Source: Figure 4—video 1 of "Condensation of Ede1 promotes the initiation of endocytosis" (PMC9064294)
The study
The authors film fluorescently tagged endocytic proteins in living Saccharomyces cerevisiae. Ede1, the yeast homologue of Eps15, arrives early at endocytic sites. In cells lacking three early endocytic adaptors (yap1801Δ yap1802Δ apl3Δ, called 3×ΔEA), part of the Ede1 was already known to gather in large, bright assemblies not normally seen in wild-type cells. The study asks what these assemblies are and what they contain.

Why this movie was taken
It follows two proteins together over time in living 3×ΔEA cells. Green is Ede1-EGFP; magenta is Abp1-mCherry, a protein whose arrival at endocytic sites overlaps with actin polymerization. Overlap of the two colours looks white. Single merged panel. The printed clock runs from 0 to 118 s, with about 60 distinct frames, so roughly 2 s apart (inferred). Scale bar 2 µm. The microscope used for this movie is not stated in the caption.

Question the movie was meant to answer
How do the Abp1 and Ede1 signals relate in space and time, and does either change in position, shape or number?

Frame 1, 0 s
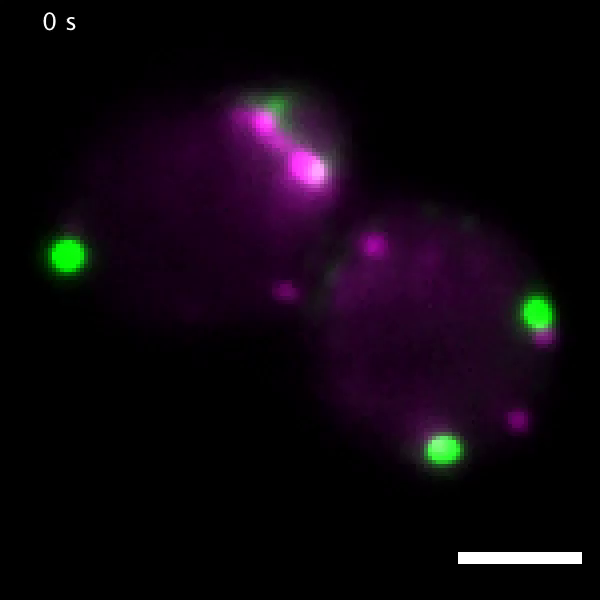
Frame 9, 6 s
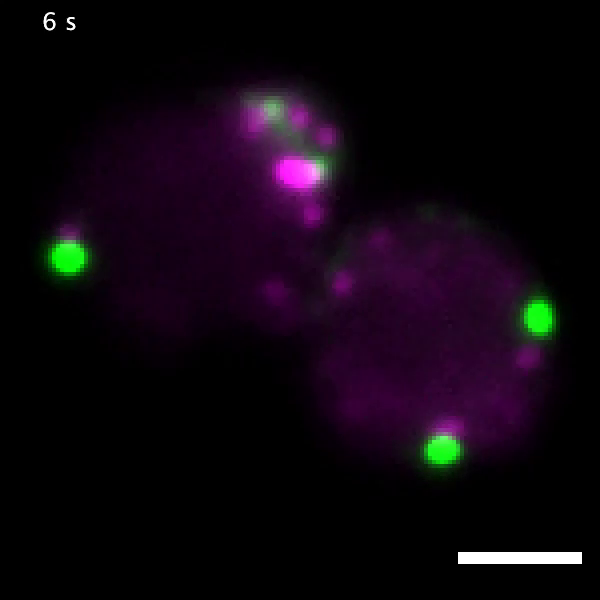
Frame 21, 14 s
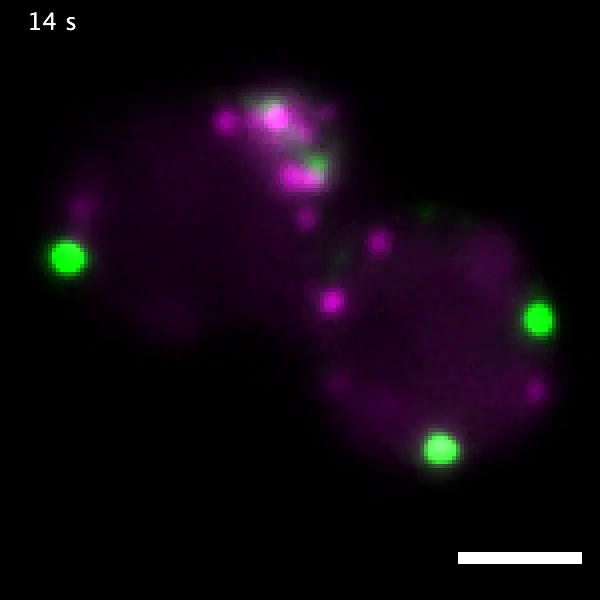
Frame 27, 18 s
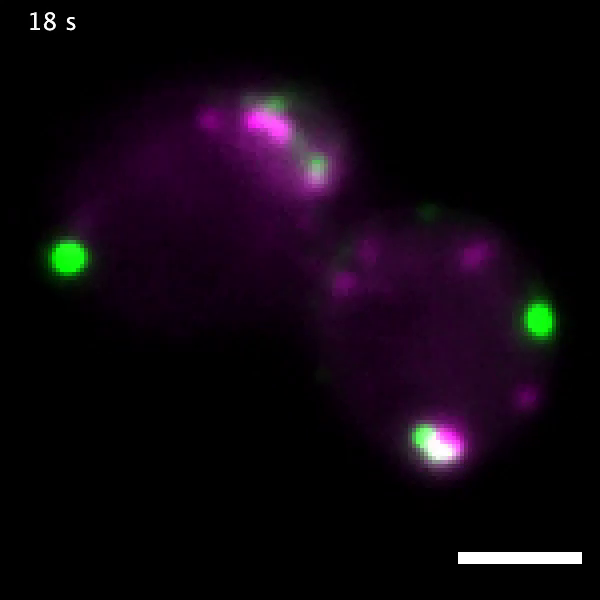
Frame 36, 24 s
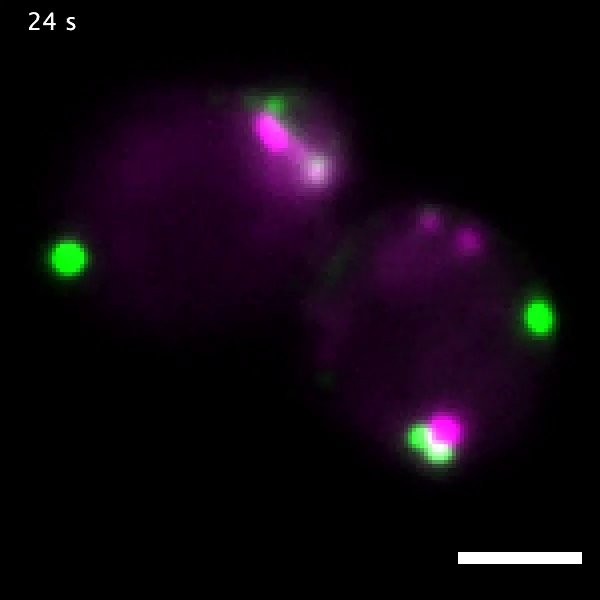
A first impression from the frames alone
Neck actin alternates between edges about every 15 s, like an anti-phase oscillation or a wave circling the neck. Frames: the edge nearest the right cell is dominant around 4-10, 34-36, 60-66 and 94-102 s; the far edge is dominant around 16-24, 46-50, 76-84 and 110-118 s. A band along the Ede1 strand often bridges the hand-over (24-30, 86-90, 106-112 s). This gives about four alternations with a full cycle near 30 s. Known: cortical actin can form waves in other cells, and polarity regulators can oscillate between sites. Inference: neighbouring sites may trigger or inhibit one another, or compete for a shared actin pool. A wave travelling round a neck seen side-on would project as this back-and-forth motion. Four cycles by eye in one neck could still be chance grouping of bursts lasting 10-20 s.

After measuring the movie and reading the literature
Actin alternates between two sides of yeast neck
In one mutant yeast cell (1 of 1 necks filmed, two minutes), the actin marker Abp1 swaps between the two sides of the presumed bud neck about every 16 seconds, more regularly than random bursts would; whether it happens in other cells, and what causes it, is untested.

The claim rests on one neck in one cell, and the tests that would establish it more widely could not be run: no other movie shows an actin marker at a neck, and there is no wild-type, end-on or perturbed neck.

Abp1 marks the brief actin bursts of yeast endocytosis. In the left cell, two Ede1 spots joined by a strand lie 1.16 µm apart, with dim Ede1 beyond. This is most simply a small-bud neck seen side-on, though no septin marker proves it.

What is seen: Abp1 swaps sides seven times, at intervals of 14-18 s, giving a cycle near 32 s. The sides correlate at -0.75. Pixels that never saturate give -0.76, so display clipping does not make the effect. Steady Ede1 spots and condensates argue against focus or drift. Independent random bursts almost never imitate the rhythm, and none of 120 pairs of spots on the neighbouring cell's cortex does.

What weakens it: the first 40 s give only -0.43, the outer flank of the far side shows no rhythm, and there are only 3.5 cycles. Phase-randomised traces reach this correlation in 3.5% of cases. Two unlinked but regular sites reach it in 1-5%, and the neck was chosen by eye. The rhythm is therefore firmer than the coupling.

Standing or circling? I first took the dips between the two sides at hand-over (5 of 7 below 0.85) as evidence against a wave, because a single circling blob never makes them. A fuller simulation overturned this: a circling wave of many patches makes such dips in about two thirds of runs. The phase map's two near-plateaus lean towards a standing alternation, but the question is open. Within each side, bursts shift towards the mother's interior, as endocytic actin would. One half-cycle resembles an Abp1 patch lifetime of 17.8 s, which is only suggestive. Cause and mechanism are untested.

The source paper uses this movie for condensates; the passages and figures I opened, including Figure 4, its supplement and both author response images, do not show neck rhythm. The nearest opened paper reports anti-correlated Cdc42 cycling at fission yeast ends, dependent on Arp2/3 endocytosis. What remains new is a faster alternation of Abp1 across one budding-yeast neck. Deciding test: unsaturated Abp1 movies of many necks, side-on and end-on, in wild type and 3×ΔEA.

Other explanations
1. Multi-patch wave circling the neck. About 30%. For: continuous bands at two hand-overs, smooth centroid motion (0.4-1.1 µm), dips like those observed, and the weak mid-strand second harmonic (0.34) reached in 37% of runs with equal front and back and 98% with a dim back. Against: near-plateaus of phase. A single rigid blob gave no dips and is unlikely.

2. Two independently recurring sites, anti-phase by luck. About 25%. For: 1-5% of regular independent pairs reach this r, one neck chosen by eye, 3.5 cycles, weak first 40 s. Against: both sites must be regular with nearly the same period.

3. Random grouping of unrelated bursts. Under 5%: burst nulls and cortex control; note the cortex control is not a neck.

4. Focus, drift, bleed-through, clipping. Under 3%: steady Ede1; unsaturated pixels give the same result.

5. Actin competition with the Ede1 condensates: not supported, |r| at most 0.41 with mixed signs across three condensates.

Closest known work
Nearest: PMC11259211 (opened), fission yeast: active Cdc42 alternates in an anti-correlated way between cell ends and needs Arp2/3-dependent endocytosis. Same: anti-phase alternation linked to branched actin. Differs: species, Cdc42/Pak1 measured, ends of a long cell, imaged at 30-60 s intervals. Left as new: a roughly 32 s alternation of Abp1 itself across a budding-yeast neck, in one cell.
- PMC11378572 (opened): mast-cell Cdc42/actin waves, 39 s after 24 h recovery from cytochalasin D. Same: tens-of-seconds Arp2/3 rhythm. Differs: broad waves, mammalian cell.
- PMC4114835 (opened): Abp1-RFP patch lifetime 17.8 s; no alternation in passages read.
- PMC11451990 (opened): yeast endocytic initiation; left out necks because sites there are too crowded.
- PMC4985162 (opened): exocytosis-coupled actin patches, relocating to the neck in large-budded cells; no rhythm in passages read.
- PMC4728132 (abstract only): competition between budding-yeast polarity sites.

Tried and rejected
Focus, drift or tilt. Clipping as the cause. Random bursts. Cortex-wide rhythm in the neighbouring cell. Competition with condensates. Single rigid circling blob. My earlier argument that dips favour standing over circling is withdrawn: it fails for multi-patch waves. Repetition in other movies: no suitable marker. Noted, not pursued: near-edge Ede1 dims when Abp1 is bright (r = -0.72), but the far edge gives only -0.24. A check failed on an import.

